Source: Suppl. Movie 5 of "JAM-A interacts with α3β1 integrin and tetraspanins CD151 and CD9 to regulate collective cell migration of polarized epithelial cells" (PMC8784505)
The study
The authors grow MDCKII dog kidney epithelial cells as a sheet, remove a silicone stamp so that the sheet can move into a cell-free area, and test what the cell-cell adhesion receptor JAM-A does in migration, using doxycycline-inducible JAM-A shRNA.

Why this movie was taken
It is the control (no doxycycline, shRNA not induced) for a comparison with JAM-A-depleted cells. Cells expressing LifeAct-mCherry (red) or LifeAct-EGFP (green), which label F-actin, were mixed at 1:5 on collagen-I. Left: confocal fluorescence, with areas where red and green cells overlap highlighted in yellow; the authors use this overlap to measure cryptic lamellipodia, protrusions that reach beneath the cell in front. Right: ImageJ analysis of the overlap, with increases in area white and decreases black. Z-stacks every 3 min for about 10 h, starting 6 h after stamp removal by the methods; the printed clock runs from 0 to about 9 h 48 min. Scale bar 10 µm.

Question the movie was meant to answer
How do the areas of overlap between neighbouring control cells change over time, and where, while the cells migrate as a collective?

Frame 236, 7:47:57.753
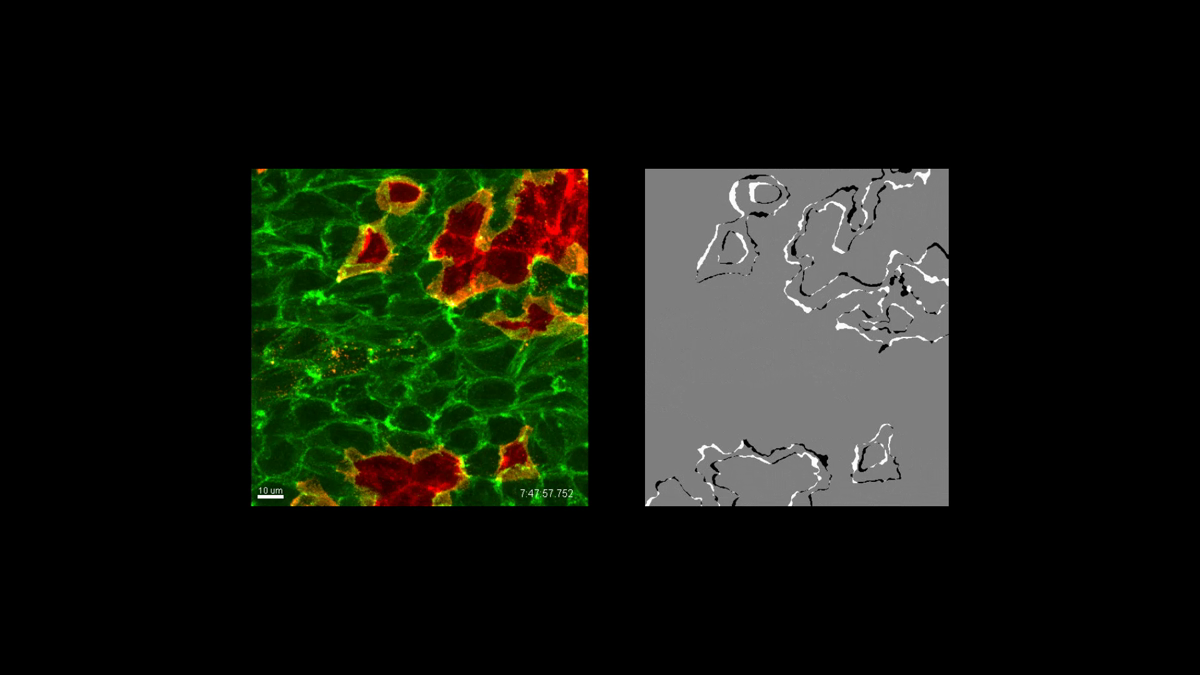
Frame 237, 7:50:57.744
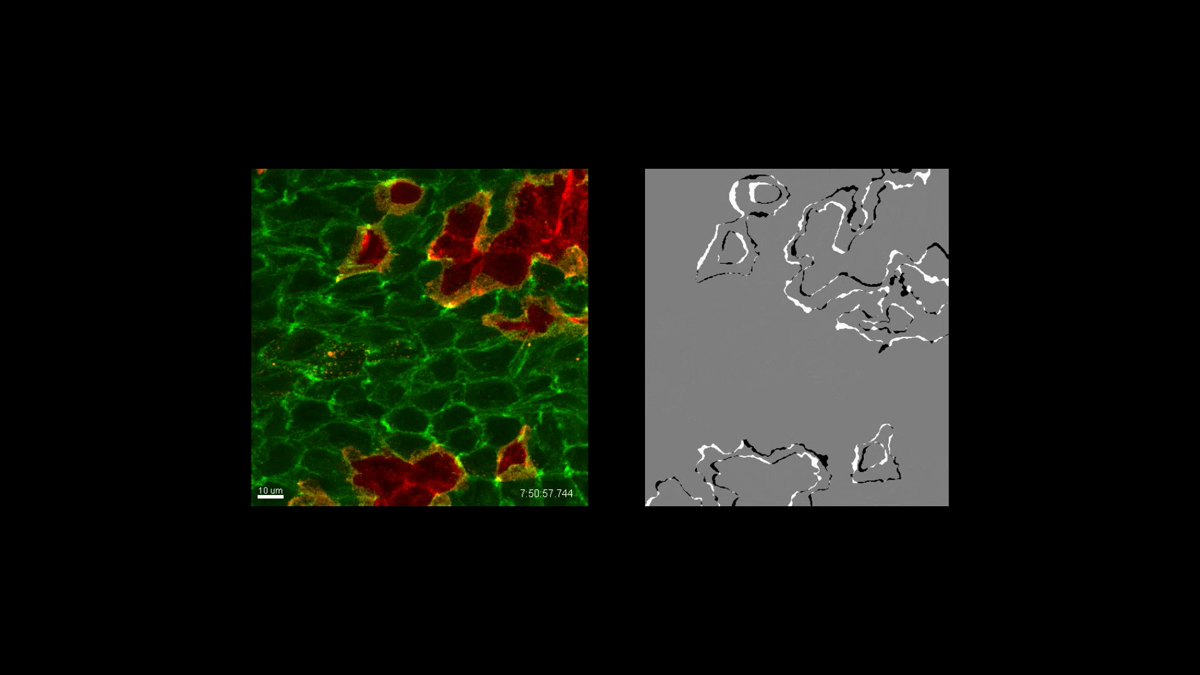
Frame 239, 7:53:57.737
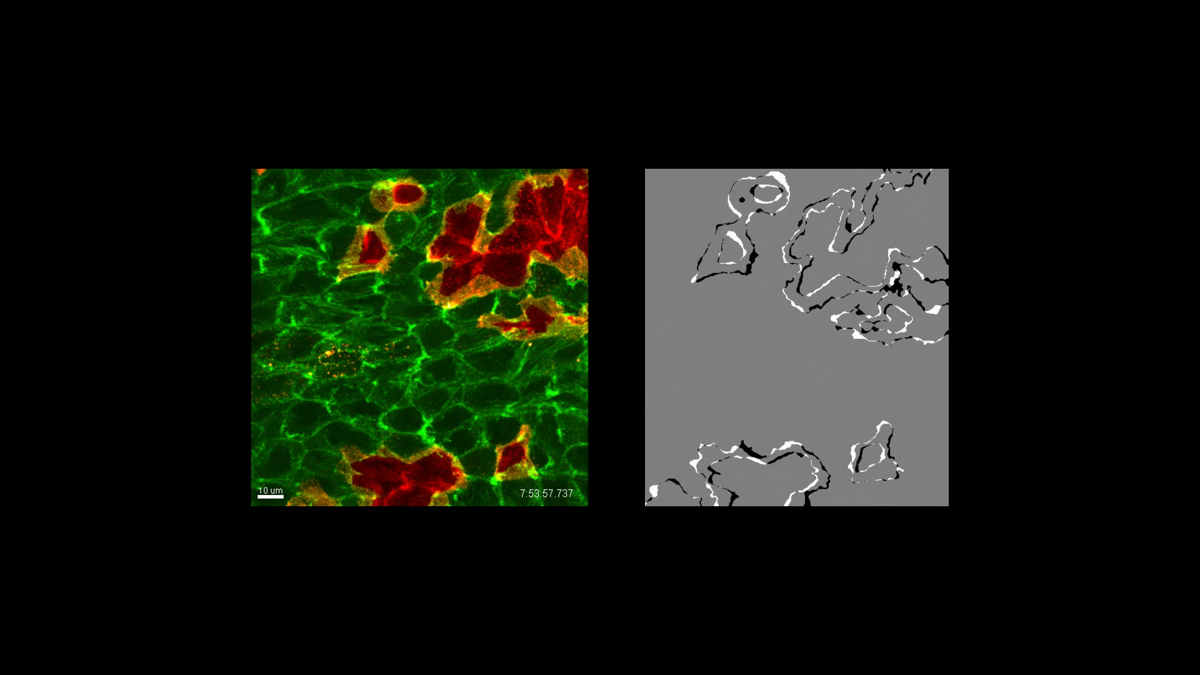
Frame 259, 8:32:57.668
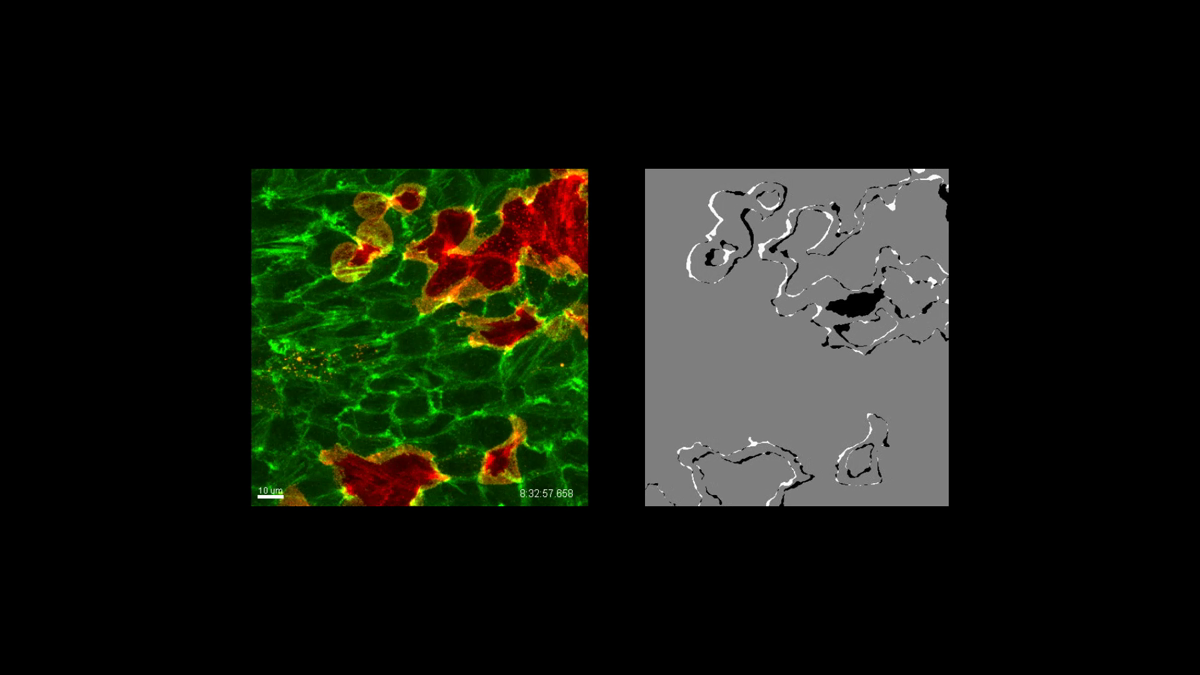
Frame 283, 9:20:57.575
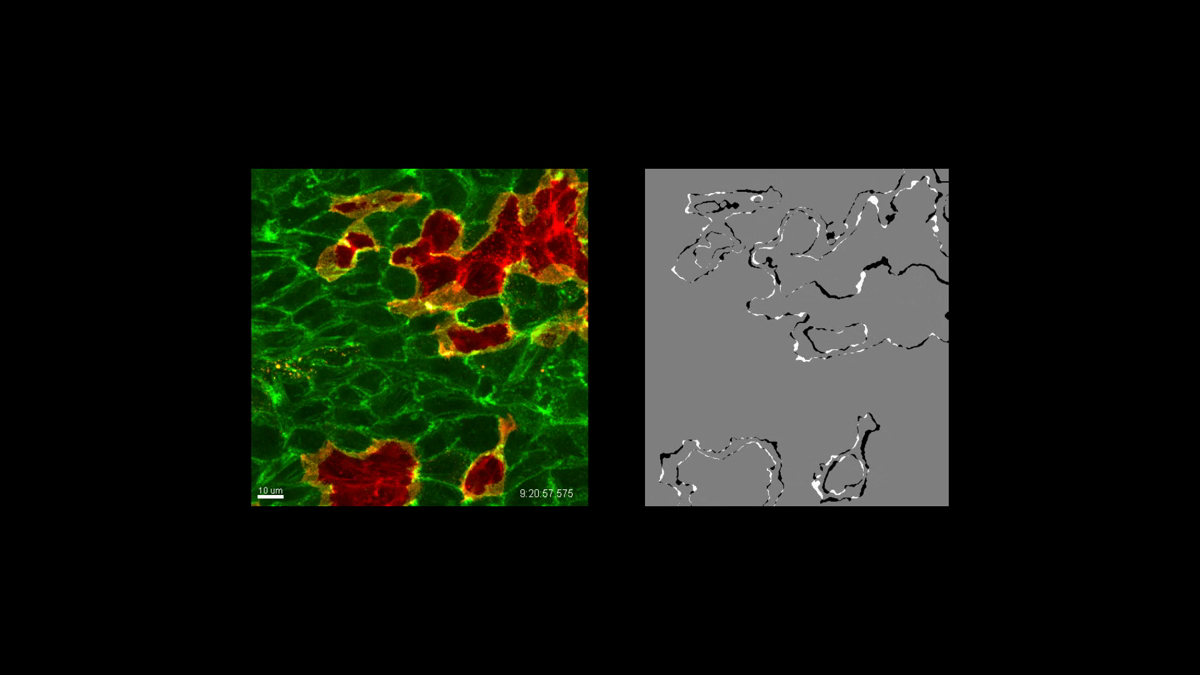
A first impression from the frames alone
Reversible near-loss of the overlap-free centre in two adjacent mCherry cells, with smooth disc-like lobes that do not look like lamellipodia. Seen: both cells become two-lobed within about 40 min. Their overlap-free centres shrink to a fraction of their earlier size and later reopen. The lobes are smooth, round and evenly overlapped, unlike the ruffled mCherry-rich fans of the tracked follower at 3:24-4:12, and the front barely advances. Inference: the cells may be temporarily submerged by EGFP neighbours, with the exposed surface pinched by a junction, instead of actively protruding. This could be an aborted extrusion or delamination, or a tissue-driven change in apical area. If so, one overlap measure pools two processes: active cryptic protrusion and passive covering.

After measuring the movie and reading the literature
The two-lobed covered cells are probably dividing
Two neighbouring cells that seemed to be nearly swallowed by the surrounding sheet look like dividing cells (no DNA label was imaged), and neighbours are already known to overlap dividing kidney epithelial cells extensively.

What is untested comes first: there is no DNA label, no z-stack, and no calls remain to rerun a failed test. Within that limit, the first reader's description largely holds, and the best reading is ordinary: both cells are dividing.

The upper mCherry cell rounds up at frames 226-238, leaving fine radial fibres, and its footprint falls from about 330 to 240-260 um2. A furrow forms at 241-244, and two smooth lobes are joined by a very bright F-actin neck. Its EGFP-free area falls from 145 to 7 um2, half of that before rounding, and reopens only to 68. The lower cell follows about 20 minutes later. It rounds weakly (footprint 390 to 320, then 412), its free area drops from 84-111 to 37 um2 and returns to 101, as two centres in two bodies with a bright border. An aborted extrusion would not end that way.

Over three movies I saw 8 such two-lobed events: 2 here, 1 in Movie 6, 5 in Movie 4. The uncovered area collapsed in 6 of 6 measured. By eye, 4 of 8 ended as two bordered bodies; two were cut off by the end of the movie, one was unclear, and the upper cell here showed no border. All repeats are in knockdown movies; 0 of 2 further control movies showed one in sampled frames. No claim about JAM-A follows.

The reader's idea that neighbours temporarily cover the cell is plausible and known: the same laboratory reported that mitotic MDCK cells are overlapped by adjacent interphase cells apically and basally (PMC4560831). That this geometry applies here is inference.

The methodological worry is weak. The paper mentions no exclusion of dividing cells, and the pair's overlap share rose from 0.70 to 0.87. But border shift, the measure that differed between conditions, was no higher in cytokinesis (0.52 gain, 0.46 loss) than before (0.53, 0.54). That is one pair, without a working positive control.

One loose end: in the upper cell the neck fades, the uncovered patches join, and the last frames show one long body without a lasting border. A regressed furrow is possible (about 25%, 1 of 8 events); overlapping daughters are as good an account, and a faint line appears in frame 292. A nuclear marker with side views would decide this and confirm mitosis.

Fig. 3 was opened; Fig. 6, the same assay with other knockdowns, was not.

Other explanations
1. Aborted extrusion or delamination (about 3%; more for the upper cell). For: free area falls to 7 um2, the cell rounds, one body at the end. Against: two similar lobes with a bright neck in 2 of 2 cells and two final bodies in the lower; 4 of 8 events over three movies end as two bordered bodies.
2. Active cryptic lamellipodia (about 2%). For: the lower footprint grows while its lobes form (320 to 412). Against: the upper footprint shrinks first, edges look smooth and round, and the shape is that of a dividing cell. The quantitative edge or texture test failed.
3. Tissue-driven covering without division, a junction pinching the cell (about 3%). Fits the bright neck and the early loss in the upper cell; does not give two final bodies.
4. Artefact of display, dimming, focus or frame averaging (under 1%). Frames around 237 are dim, but red mask, green mask and outline agree over tens of distinct frames.
5. Division followed by furrow regression, upper cell only (about 25%; 1 of 8 events). For: the neck fades at about 273-286, the two uncovered patches join by about 285-289, and no lasting mCherry border crosses the final body although the pair below keeps one. Against: daughters may slide over one another; a faint line may cross the centre in frame 292, though not in 291 or 294; no nuclei are labelled; only about 20 min remain.

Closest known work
Nearest: PMC4560831 (opened at passages), JAM-A and spindle orientation, same laboratory, MDCK: 'Mitotic MDCK cells round up and were overlapped by adjacent interphase cells, both at the apical and the basal side', 'extensively overlapped by neighbouring cells', citing an earlier report. Same: cell line, rounding, extensive overlap. Differs: filter-grown cells for the passage on overlap, still 3D views, no migration, no time course. Left as new here: only a live two-colour time course of closing and reopening in a migrating sheet (6 measured events, two or three with reopening measured), a new setting for a known thing.
PMC12324399 (opened at passages): apical displacement, loss of basal area and reinsertion of daughters in mouse intestinal organoids and a model. Same: reversible footprint change. Differs: tissue; basal, not apical, area.
PMC11744050 (opened at passages): apical mitotic rounding in MDCK, restrained by alpha-catenin phosphorylation. Differs: no two-colour overlap.
PMC4696517 (abstract in search only): MDCK cells round up against lateral confinement.
PMC4822036 (abstract in search only): Rab35 couples cytokinesis and lumen opening in MDCK cysts.

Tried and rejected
Frame blending as a source of double shapes: rejected.
Inflation of the authors' border-shift measure by division: came out against it for this pair. With their type of formula on my masks, overlap gain/loss per perimeter was 0.53/0.54 before (frames 204-224), 0.26/0.45 in rounding, 0.52/0.46 in cytokinesis and 0.33/0.38 after; only the overlap share of the footprint rose, 0.70 to 0.87. One pair, and the positive control (migrating follower) failed to run, so this null result does not count as proof of absence.
Comparing division frequency or depth of covering between control and knockdown: not done, too few movies. First crops missed the cells.

